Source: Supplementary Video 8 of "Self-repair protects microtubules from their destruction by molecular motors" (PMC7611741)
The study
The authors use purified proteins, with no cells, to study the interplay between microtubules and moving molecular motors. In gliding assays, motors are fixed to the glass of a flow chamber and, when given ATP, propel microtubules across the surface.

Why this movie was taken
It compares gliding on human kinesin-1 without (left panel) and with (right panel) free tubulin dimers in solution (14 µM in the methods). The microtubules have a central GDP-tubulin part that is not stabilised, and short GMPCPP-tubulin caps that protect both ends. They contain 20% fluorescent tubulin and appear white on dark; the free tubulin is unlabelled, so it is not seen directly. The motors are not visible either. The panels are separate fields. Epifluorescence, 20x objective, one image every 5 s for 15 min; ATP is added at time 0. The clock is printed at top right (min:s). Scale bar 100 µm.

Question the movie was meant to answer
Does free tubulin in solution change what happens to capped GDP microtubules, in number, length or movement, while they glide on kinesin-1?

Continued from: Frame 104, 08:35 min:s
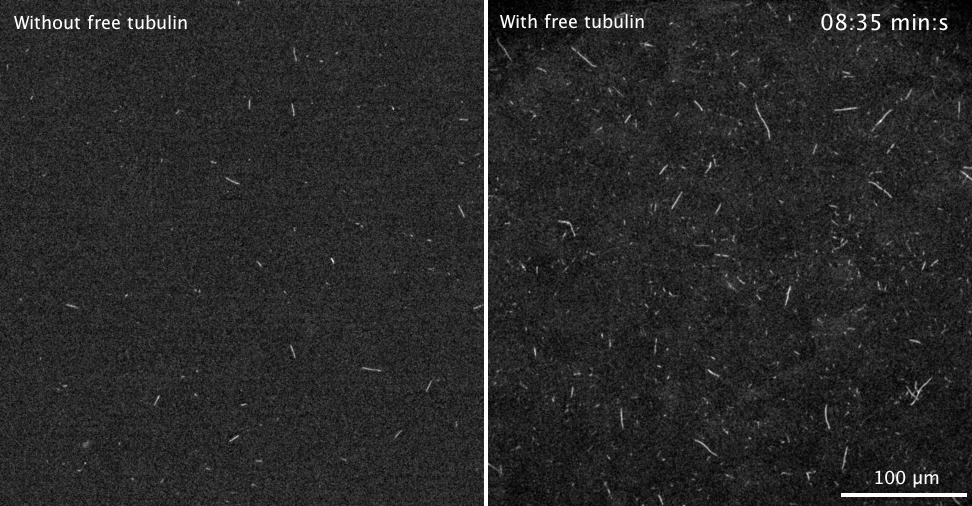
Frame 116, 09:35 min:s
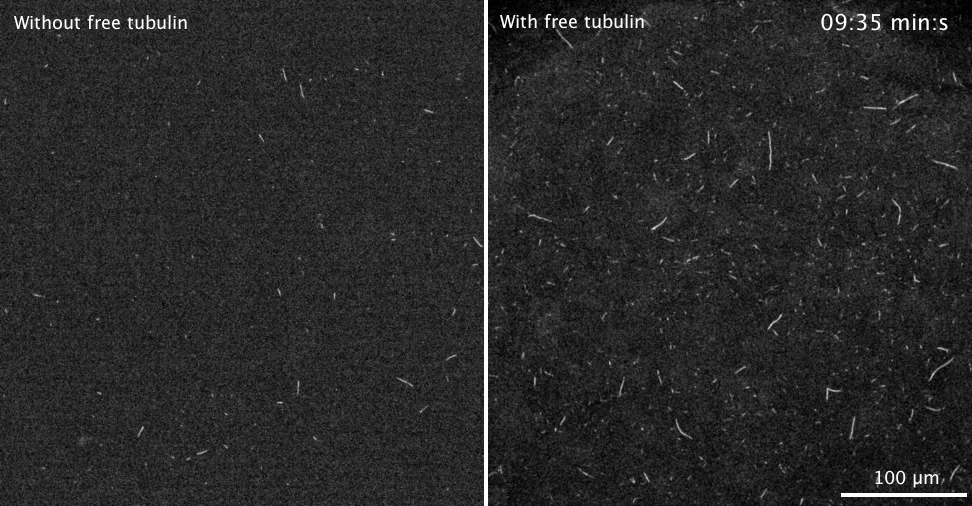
Kinesin-1 keeps both populations gliding, and without free tubulin another of the longer survivors is lost. A filament of about 11–12 µm above and left of centre is whole at 08:45, about 8 µm at 08:50, a speck at 08:55 and gone by 09:00. Its tip glides on while the trailing end is eaten back at roughly 0.6 µm/s, so this is depolymerisation of exposed GDP lattice and not detachment. A smaller piece of about 6 µm nearby vanishes at about 09:15 without resolved shortening. About a dozen others, roughly 5–14 µm, travel about 28 µm at little-changed length.

With free tubulin, filaments up to about 28 µm persist through more bending. One hook straightens, a straight filament near the right curves strongly, and another lower down folds into an L by 09:15, probably because its leading tip caught while motors pushed on. The splayed group resolves into a gliding filament of about 24 µm and short pieces. This favours converging neighbours over breakage.

Speeds stay near 0.36–0.39 µm/s with tubulin and 0.47–0.48 without, so the filaments losing length are also the ones driven faster.

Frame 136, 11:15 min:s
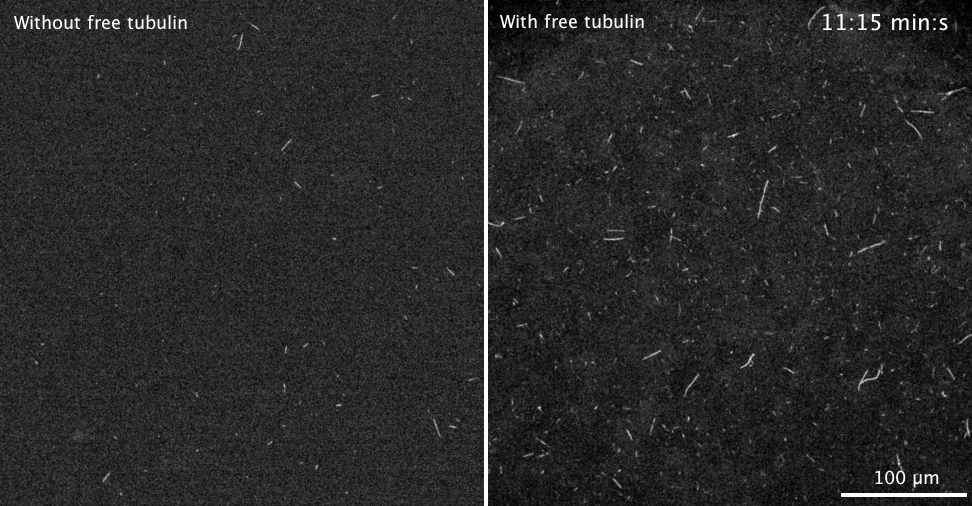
Kinesin-1 keeps both populations gliding, and without free tubulin several of the short survivors are lost in these 100 s. A filament of about 10 µm at the left edge is eaten back from its trailing end and gone by 10:00. Near the bottom, one of about 10 µm shows a gap in its middle at 10:05, and both halves are gone by about 10:25, a shaft break even in a short filament. One of about 12–13 µm right of centre shrinks from its trailing end between 10:30 and 10:45 to a small remnant, and a piece of about 7–8 µm toward the right goes at about 10:45. The clearest survivors, roughly 8–16 µm long, travel about 43–46 µm at little-changed length, while another of about 11 µm glides in from the top.

With free tubulin, the longest clear shaft still measures about 30 µm after moving some 38 µm. The L-shaped filament opens, then forms a T as another glides into it from below, so this junction is a collision, not a break or branch. The curved filament at the right straightens at an unchanged length of about 22 µm. It carries a dim notch between its two parts that has been there since 00:00, and the notch neither widens nor moves along it, so it is not an active break.

Speeds remain near 0.39 µm/s with tubulin and 0.46 without, so the gap in survival persists without motors stalling.

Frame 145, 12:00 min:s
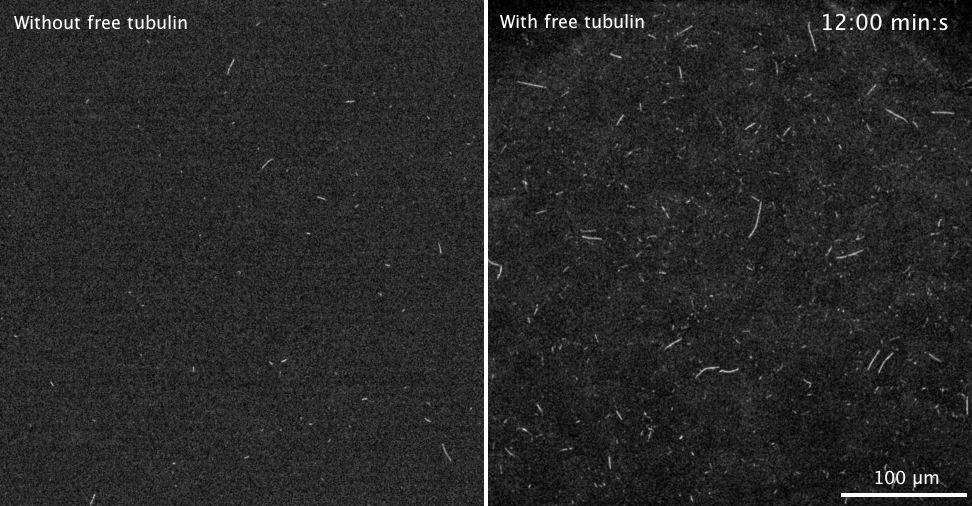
Kinesin-1 keeps driving both populations, and no clear long-filament loss occurs in either field. Without free tubulin, about ten microtubules of roughly 5-13 µm can be matched across the interval, each advancing about 20-22 µm at little-changed length. One of the shortest, about 5-6 µm and right of centre, passes a neighbour at 11:45 and then fades to a speck by 12:00, so even very short filaments are not fully safe. The rest continue to tolerate motor stepping.

With free tubulin, the longest clear shaft still measures about 29-30 µm as it bends gently, and the branch near its trailing end is a short neighbour crossing it. The T separates into two nearly parallel filaments of about 17 µm, confirming a collision: the L-shaped one straightens, probably as motors captured its redirected tip. Lower in that field, two filaments of about 17-20 µm glide toward each other and nearly meet, so the long wavy line they form is apposition, not growth or end-to-end joining.

Speeds stay near 0.36-0.43 µm/s with tubulin and 0.45-0.49 without.

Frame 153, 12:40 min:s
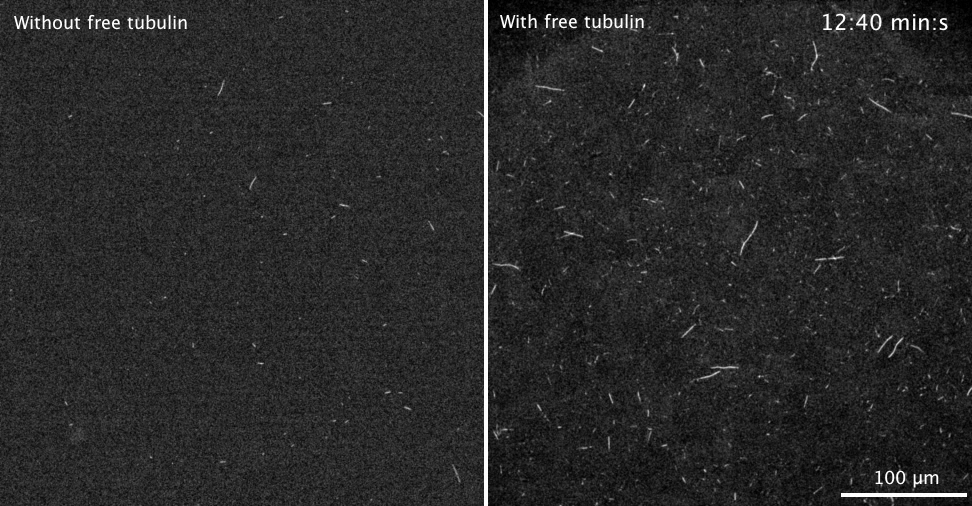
Kinesin-1 continues to drive both populations with no clear loss of a followed microtubule, so the late calm without free tubulin has not broken. About a dozen survivors there, roughly 5-13 µm long, each advance 18-20 µm at little-changed length. A filament at the bottom edge probably just glides out of view, while another enters from the right, so neither changes survival.

With free tubulin, the longest clear shaft remains about 28 µm as it develops a gentle S-bend. The two filaments that nearly met slide past each other in opposite directions and exchange sides, each still about 17-21 µm long. That rules out lasting end-to-end joining and shows that motors propel neighbours independently, each according to its own polarity. The hook at the left edge straightens to at least 19 µm, whereas a filament at the top becomes wavy, probably as its leading tip is deflected.

Speeds remain about 0.38-0.43 µm/s with tubulin and 0.45-0.49 without.

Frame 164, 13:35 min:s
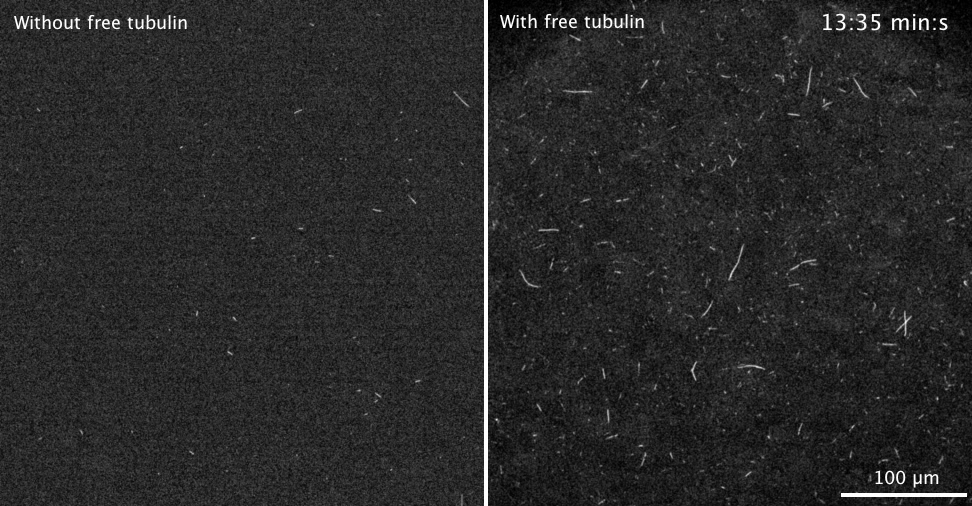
Kinesin-1 keeps both populations gliding, but without free tubulin the late calm breaks. A filament of about 13 µm near the top is whole at 12:50, clearly shorter by 12:55 and gone by about 13:10. Another of roughly 11 µm, just above the centre, holds until about 13:10, dwindles to a speck by 13:25 and is gone by 13:30. In both, the leading tip keeps gliding while the trailing end is eaten back at roughly 0.6-0.8 µm/s, which fits GDP lattice peeling from a breach and not detachment. In kinesin-1 gliding generally the trailing end is the plus end. These were among the longest remaining there, so tolerating minutes of stepping postponed failure without making the filaments immune. About ten others of roughly 5-12 µm glide on at little-changed length, and one of about 16 µm that entered from the right is intact.

With free tubulin, the longest clear shaft remains about 28-29 µm and its S-bend eases. Two neighbours at lower right converge into an X as a third glides clear, so this is crossing. One of the pair that passed each other folds sharply, probably after its leading tip caught, without evident loss.

Speeds remain about 0.38-0.41 µm/s with tubulin and 0.44-0.48 without.

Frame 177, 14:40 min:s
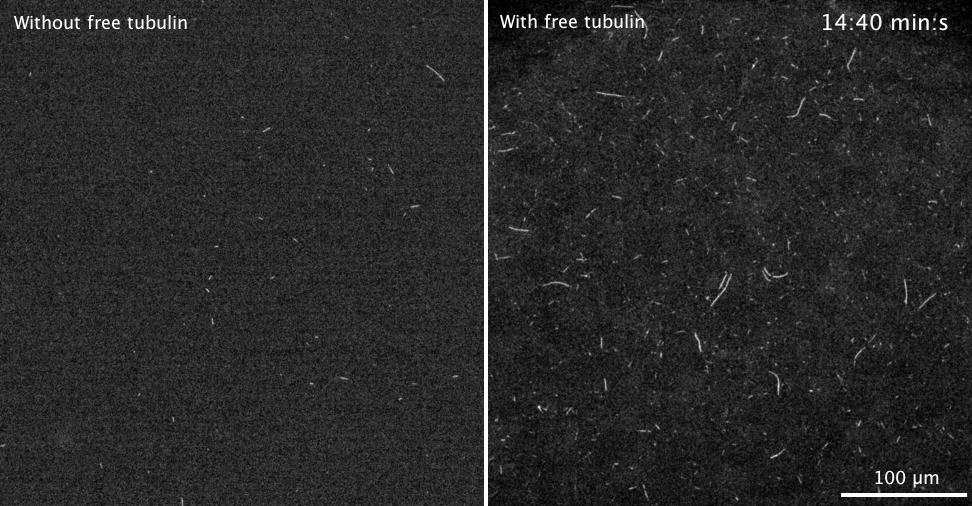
Kinesin-1 keeps both populations gliding, and without free tubulin the attrition pauses again. About a dozen survivors there, roughly 5-12 µm long, plus the one of about 16-17 µm that entered from the right, each advance 28-31 µm at little-changed length. That longer filament, intact for another 65 s, shows that length may raise the chance of failure but does not set its moment, as expected if breaches arise at random.

With free tubulin, the longest clear shaft remains about 28 µm. A short filament slides alongside it in the opposite direction, so the apparent doubling is passing, not splitting. The X opens to a V and separates into two intact filaments of about 16-18 µm, confirming a crossing. The folded filament straightens, while two others bend at their leading tips, probably as motors capture the deflected tips.

Speeds remain about 0.37-0.40 µm/s with tubulin and 0.44-0.48 without.

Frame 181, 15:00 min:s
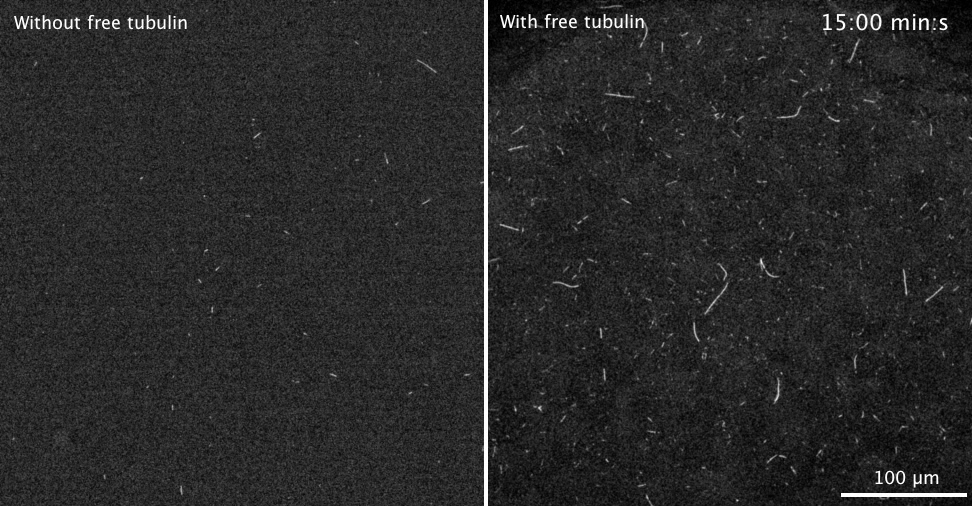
Kinesin-1 still propels both populations as the movie ends, and no followed microtubule is clearly lost in these 20 s. Without free tubulin, about a dozen survivors of roughly 5-12 µm and the one of about 17 µm each advance 8-10 µm at little-changed length. With free tubulin, the longest clear shaft remains about 28-30 µm. The short filament that ran alongside it emerges beyond its trailing end and bends, confirming passing rather than splitting. A hook lower down straightens, while a neighbour's leading part turns sharply.

Over 15 min, the initially long filaments vanished without free tubulin, often shrinking first, while filaments of 20-30 µm lasted with it despite repeated bending. Free dimers therefore appear to protect gliding microtubules, probably by filling shaft gaps or regrowing exposed ends. Neither process is visible, the starting populations differed, and without a motor-free control these fields cannot show that kinesin caused the damage. Gliding continued throughout, slightly slower with tubulin.

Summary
Surface-bound kinesin-1 uses ATP to step along microtubules and so pushes them across the glass. GMPCPP caps protect each strained GDP-tubulin core, so a lost cap or shaft break should expose it to rapid depolymerisation. Motors moved both populations by 00:30 and throughout the movie.

Without free tubulin, loss began at once and went filament by filament. Total microtubule length fell by about a fifth in the first 30 s, by half by 02:00 and by more than 90% by 15:00. Some shafts opened a gap in the middle and both sides vanished within seconds (01:55, 03:35, 04:25, 05:10); others were eaten back from one end. By 06:45 no filament over 20 µm remained. Attrition then slowed but did not stop: short filaments still shrank and vanished one at a time until about 13:30. By 15:00 mainly sparse filaments of 5–12 µm remained, plus one of about 17 µm that had glided in.

With free tubulin, total length fell by only about 14%, and microtubules of 20–30 µm persisted to 15:00 despite collisions, hooks and arches that repeatedly straightened. One of about 22 µm can be followed for all 15 min, with a dim notch that never widened. Apparent forks mostly resolved into crossing neighbours.

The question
Yes for number and length, within these two fields: gliding microtubules last far better with free tubulin. The fields start with similar numbers of detectable microtubules, about 400 each; about 50 remain without tubulin and about 370 with it. The 00:00, 02:00, 06:45 and 15:00 frames show this best. Shortening and mid-shaft gaps before loss (05:10–05:25, 12:50–13:30) favour depolymerisation over detachment, and survivors do not dim, so bleaching is not the cause. Movement continues in both, slightly slower with tubulin.

Companion recordings from the study fit this: a second capped-GDP field without tubulin declines similarly, whereas taxol- or GMPCPP-stabilised microtubules gliding for 15 min decline little. The movie answers only partly as regards cause. There is one field per condition, unlabelled tubulin hides repair and regrowth, and no motor-free control is shown, so kinesin-induced damage remains an inference here. Other work supports it: without free tubulin, half of gliding capped microtubules were lost in about 14 min, but 85% lasted 30 min on motors held static (PMC13159159).

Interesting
1. Long microtubules without tubulin mostly failed first, while shorter ones lasted. Breaches may arise at random along the shaft, giving longer cores more risk. Moderately sure of the trend, less of the cause, since some survivors may be cap-rich remnants. Test: measure survival against initial core length, with differently labelled caps and cores, with and without ATP.

2. Microtubules glided at about 0.39–0.41 µm/s with tubulin and 0.46–0.47 without, from the first minute on. Free dimers might occupy motors, or temperature or motor density might differ. Sure of the gap in these fields, unsure of its cause. Test: titrate or wash out tubulin within one chamber, using stabilised microtubules.

3. Without tubulin, eight of ten shrinking filaments whose two tips could be followed were eaten back from the trailing end, at roughly 0.5–0.8 µm/s, while the leading tip kept gliding. In kinesin-1 gliding the trailing end is generally the plus end, so the plus-end cap or the lattice beside it may be the weaker site, or plus ends exposed by unseen breaks may simply shrink faster. Moderately sure of the bias from few filaments, unsure of the cause. Test: polarity-marked, two-colour caps at higher magnification, on kinesin and on dynein, which reverses which end leads.

